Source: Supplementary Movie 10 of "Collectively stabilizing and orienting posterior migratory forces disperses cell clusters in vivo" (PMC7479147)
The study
The authors use two-photon live imaging of Drosophila embryos to study how primordial germ cells (PGCs), which start as a tight cluster enclosed by the endoderm, come apart from each other, and what the receptor Tre1 does in this.

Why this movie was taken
Single cells are hard to follow in a crowded cluster of about 30, so small numbers of labelled PGCs were transplanted into early embryos that have no PGCs of their own. This movie is a crop around one wild-type PGC inside the endoderm, before the endoderm undergoes its epithelial-to-mesenchymal transition. Single panel, maximum intensity projection. The signal is myosin II regulatory light chain tagged with 3xGFP, shown in pseudocolour (dark to bright means low to high intensity). The cyan line is the cell's trajectory. The endoderm is not outlined in this crop. The printed clock runs from 0 to 24 min over 25 frames, about 1 min apart. No scale bar is visible in the frames checked.

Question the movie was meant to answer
How does a single wild-type PGC move when few other PGCs are around it, and how is myosin II distributed in the cell over time?

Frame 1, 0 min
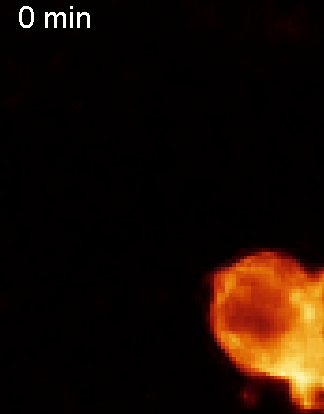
Primordial germ cells are the future eggs and sperm. In the Drosophila embryo they are carried inside as a tight cluster held together by E-cadherin (PMC13273321) and enclosed by the endoderm (the posterior midgut primordium). They must later separate, cross this epithelium and travel to the gonad. Myosin II pulls on cortical actin. At later stages, Drosophila PGCs stay round and move by contractility concentrated at the rear, which draws the cortex backward over the whole cell (PMC9473612). Without the receptor Tre1, a GPCR, PGCs fail to separate. Here the endoderm is still epithelial, so a wild-type PGC with few neighbours can show whether it moves by itself within this enclosure, and where its myosin goes as it does.

At the start, the PGC is rounded, apart from short knobs near its junction with other labelled material. Its myosin light chain is spread through the cell and along the cortex, and is weaker in a central region that is probably the nucleus. In the uncropped view of this embryo the adjoining material is a single second PGC, rich in myosin on the same shared side. The strong signal there could mean an early contractile rear in both cells or a contact-enriched cortex, and overlap of the two would also add brightness. No track is drawn yet, so the direction of movement, and therefore which side is the rear, remains unknown.

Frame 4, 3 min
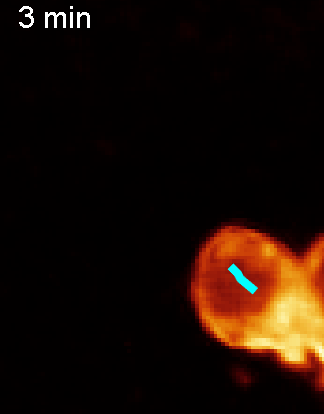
The PGC is now shifting obliquely, partly away from its neighbour and partly alongside it, and this gives it a provisional front and rear. Its track covers roughly a third of a cell diameter in 3 min. Myosin light chain stays strongest on the contact and trailing side, while the leading cortex is thin and weaker. A contractile rear driving the body toward a softer, rounded front would fit this pattern.

That does not yet show self-driven migration by this cell alone. The neighbouring PGC comes further into view as it moves in much the same direction, so the two may advance as a pair or one may pull the other. Carriage by the whole embryo is less likely, because a third PGC in the uncropped view shifts slightly the opposite way in these 3 min. Local endoderm movement could still contribute. The cleft between the pair is sharper, yet they remain joined in projection, and brightness at the junction includes the neighbour's own myosin. The PGC remains rounded with no long protrusion, as expected of the rearward cortical flow by which these cells are known to move at later stages (PMC9473612), though flow is not resolved here.

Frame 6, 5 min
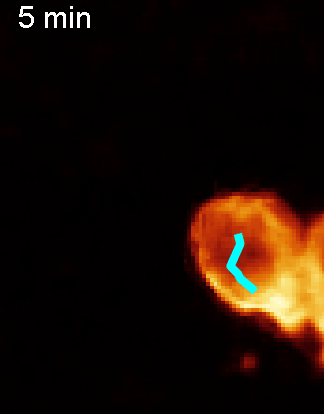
The PGC has turned, and its myosin now lies behind the new heading more than along the contact. The track bends from oblique to running alongside the neighbour, so the contact, which I called part of the trailing side, is becoming a flank. Myosin light chain is now strongest at the narrowing rear corner and forms a crescent along the adjacent free cortex, where no neighbour overlaps. The upper part of the contact is dimmer by comparison. This supports a real cortical enrichment in the PGC, as expected if contraction at the rear drives the body toward a broad, weaker front. Whether myosin set the turn or followed it cannot be told here.

The neighbouring PGC turns and advances by about the same distance, with its own bright rear beside the shared corner, so the two may migrate as a pair or one may pull the other. A small labelled fragment behind them moves less, and a third PGC elsewhere in the embryo does not follow them, which argues against uniform drift. The cells have not separated.

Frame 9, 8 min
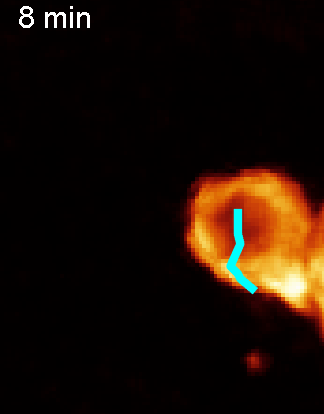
The PGC now holds a steady heading, and its polarity persists: myosin light chain gathers into a compact, very bright focus at the rear corner beside the neighbour, while the front stays broad and weaker. The track runs straight for about a fifth of a cell diameter. The rear corner and the dim, probably nuclear, region advance with the front, so the whole body is translocating rather than only bulging forward.

The free rear flank keeps its cortical myosin and briefly straightens at 7 min before rounding again, as a cortex under tension might. The leading cortex is not myosin-free; it carries moderate, changing patches, so the polarity is a gradient, probably with contraction strongest behind.

The pair is beginning to diverge. In the uncropped view the neighbouring PGC veers to the far side and advances only about half as far in these 3 min, so it is no longer simply towing this cell. The small fragment behind stays almost still and a distant third PGC does not follow, which adds evidence against whole-field drift. The rear focus still lies at the contact, so the neighbour's myosin may contribute to it, and the cells are still joined in projection.

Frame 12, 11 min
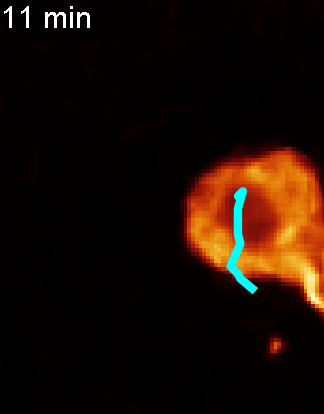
The PGC makes one more forward step and then stalls, and its front-rear myosin gradient fades with the stall. Up to 9 min the body advances with myosin light chain packed into the rear corner. A dim gap briefly separates this focus from the neighbouring PGC, so much of the signal belongs to this cell. By 10 min the track has hooked slightly back. The rear corner is still bright, but myosin has also risen at the front and along the flank facing the neighbour, so a bright rear alone does not guarantee progress.

Meanwhile the neighbour turns aside, as the uncropped view shows, and the broad contact narrows at the rear. By 11 min the compact focus has thinned to a strip running from the rear corner to the neighbour's own rear. This is probably a tail stretched between the separating cells, so residual adhesion may be holding the PGC back, although blocking by the unseen endoderm would look similar. The rear cortex is flatter, the front has bulged toward the neighbour, and myosin is more even around the cell, as if polarity were relaxing.

The small fragment shifts forward while the PGC stays put, so it is not a fixed reference. The third PGC, which has drifted slightly the opposite way since the start, argues better against whole-embryo motion.

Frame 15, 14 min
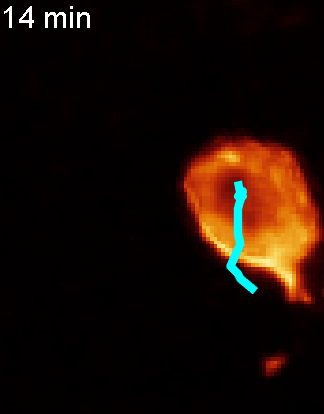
The PGC rebuilds its polarity after the stall, and rear myosin recovers before the body moves. At 12 min myosin light chain is still fairly even around the cell, apart from the bright rear corner. By 13 min it is gathering in the rear cytoplasm and corner while the track barely changes, and by 14 min it forms a sharp band along the rear cortex just as the track takes a small step along the old heading. This order fits contraction restarting propulsion, although one short step cannot prove it.

The cell lengthens along this axis, and its dim, probably nuclear, region shifts toward the front, as if rear contraction pushed the contents forward. The strip is now clearly a tapered tail of the PGC, pointing to the neighbour's rear. Dark space opens along the flank that faced the neighbour, and in the uncropped view the two bodies are apart, with only the faint tail tip still close to the other cell. Other wild-type PGCs in this study also leave the cluster with tails that are kept or lost. The fragment moves backward meanwhile, which argues against simple uniform drift.

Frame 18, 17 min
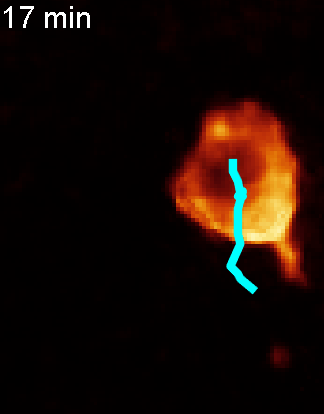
The PGC resumes migration with myosin light chain forming a broad cap across the rear, and loses the far part of its link to the neighbour. The track advances by 15 min, barely changes at 16, then advances again. From 15 to 17 min front and rear both advance in each minute, and the front gains slightly more, drawing out a narrower, myosin-poor bulge. Which end leads cannot be resolved at one frame per minute. Pressure or cortical flow from rear contraction could each produce this. The dim, probably nuclear, region stays toward the front, and one small myosin patch persists there.

The tail behaves like a tether: by 15–16 min a faint thread runs from it out of the crop, into the gap beside the neighbour's rear, and by 17 min only a short stub remains visible. In the uncropped view a small bright fragment then lies near the neighbour's own tail, so the thread may have broken, though that fragment could come from the neighbour. Dark space borders the flank that faced the neighbour, so the rear cap belongs to this PGC. The neighbour is now displaced sideways and no longer advances with it, which weakens the idea that the neighbour carries it, though the endoderm could still contribute.

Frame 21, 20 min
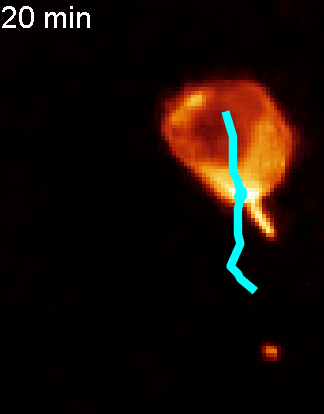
The PGC drags a tethered tail forward and then appears to release it in part, making its largest step as the tail shortens. The far thread has gone by 17 min, but from then to 19 min the remaining tip hardly moves while the body advances, so the tail is drawn out again, to about twice its length. By 20 min the tip has sprung about half a cell diameter toward the body, leaving a tail roughly half as long. The tip was probably still anchored until then. By now the neighbouring PGC lies across a clear gap, so the anchor is more likely the endoderm or material left between the cells.

Myosin light chain gathers from a broad rear cap into a bright focus at the tail's base and also fills the tail, as expected if contraction pulls the rear loose. Loss of adhesion could equally have triggered release.

Over this interval the rear moves farther than the front, so the body catches up with its earlier bulge, and the front broadens. A myosin patch now lines one leading flank, perhaps restraining that bulge. The nearby fragment moves little and the neighbour does not advance, so this movement looks largely cell-driven.

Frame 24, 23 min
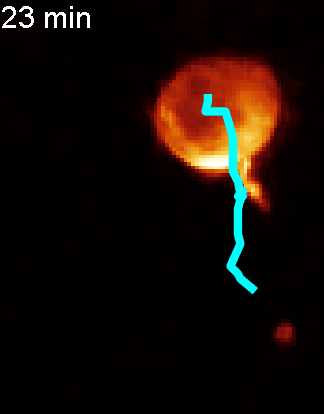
The PGC keeps its rear contractile zone but advances more slowly and rounds up. Its track sidesteps at 21 min, then takes two short forward steps. Myosin light chain spreads into a broad rear cap at 21 min, then condenses into a dense plate on the rear cortex beside the tail's base, so the rear persists through the change in heading.

The tail is still held: its tip stays almost put through 22 min and the tail lengthens again, then by 23 min it shortens, kinks and dims. Slackening after partial detachment would fit, so release probably comes in stages.

The leading-flank myosin patch fades, and by 23 min a weaker streak lies farther back. Rearward cortical flow could have carried it, since myosin foci are known to flow rearward in migrating PGCs (PMC9473612), or it may have assembled anew. The front, briefly two-lobed, becomes smooth and myosin-poor.

After 21 min the fragment also moves forward, though veering to the other side, and the distant third PGC shifts slightly forward too, so tissue motion may contribute to these last steps.

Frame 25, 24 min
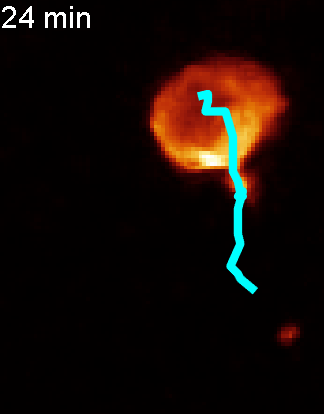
The PGC pauses and changes shape while its contractile rear persists. Its track makes only a small sideways step, and front and rear hardly advance, but the cell widens and pushes a blunt, myosin-poor corner out of one flank. The adjoining rear flank straightens. Pressure from rear contraction may be bulging a weaker patch of cortex there, perhaps testing a new heading, but one frame cannot separate this from squeezing by the unseen endoderm.

Myosin light chain condenses from a rear plate into a shorter focus beside the tail's base. The tail dims and its tip draws closer to the body while the body stays put, which strengthens the case for retraction after detachment, though the track hides part of it.

Over 24 min the PGC has moved a net distance of about 1.8 cell diameters, in steps and stalls, with myosin mostly behind. Its former partner has left in a different direction and a third PGC took yet another path, which uniform tissue drift cannot explain. This supports self-driven, rear-polarised migration before the endodermal transition, although local tissue motion is not fully excluded and myosin's causal role is untested here.

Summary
The wild-type PGC moves like an amoeboid cell: it stays compact, with a myosin-rich rear that probably drives the body toward a broad front with less myosin. At 0 min the PGC is rounded and its myosin is strongest on the side shared with one neighbouring PGC. From 3 to 5 min the two advance together and turn, and myosin concentrates at the rear. From about 8 min the neighbour veers away. This cell advances until about 9 min, then stalls as its contact narrows to a tail. Myosin evens out by 11 min, gathers at the rear again by 13 min, and forms a sharp rear band at 14 min as movement resumes. From 15 to 20 min the cell advances and the tail stretches into a thread. The far thread is lost by 17 min, and the rest shortens at 20 min, lengthens slightly, and shortens once more by 23–24 min, so release appears staged. The PGC then slows, sidesteps and rounds up, still with rear myosin. Net displacement is about 1.8 cell diameters.

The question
The movie answers this partly, and clearly for the pattern. A PGC with few neighbours moves persistently but in steps, with a turn (3–5 min), a stall (9–13 min) and late sidesteps (21–24 min). Myosin II is cortical and cytoplasmic, and polarised to the rear for most of the track, best seen at 14, 17, 20 and 24 min, when no neighbour overlaps the rear. Polarity weakens around 10–12 min, and the front sometimes carries myosin patches.

Self-driven migration is likely. In the uncropped movie the neighbour leaves in a different direction, and a third PGC moves slightly backward while this one first advances, so uniform drift cannot explain the track. Local movement of the unmarked endoderm remains possible. In the companion movie a single tre1 mutant PGC doubles back and its bright myosin patch changes sides, which fits a role for Tre1 in stabilising polarity, but one cell of each kind cannot show what is typical, and neither tests whether myosin is required.

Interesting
First, rear myosin recovers at 13 min, before the step at 14 min, yet the cell stalls at 10 min with its rear corner still bright, as myosin also rises at the front. Contraction may be insufficient when polarity weakens or when adhesion or confinement resists. Confidence is low, from one stall. Faster imaging of many PGCs, with optogenetic RhoA activation or inhibition at the rear, would test it.

Second, the tail first points to the neighbour's rear, then its tip holds in the gap between the cells while the body advances (17–19 and 20–22 min), and finally draws in. The tail is probably a residual adhesion, perhaps through E-cadherin, which holds the PGC cluster together (PMC13273321). I am fairly sure it is tethered, but unsure to what after 17 min. Labelling E-cadherin and both partners, then cutting the tail by laser and measuring recoil, would help.

Third, a myosin patch lines one leading flank around 20 min and fades by 23 min, with a streak farther back. It could restrain a bulge or be carried by rearward cortical flow, which is known in migrating PGCs at later stages (PMC9473612). Confidence is low. Fast imaging of myosin, F-actin and membrane would distinguish flow from new assembly.

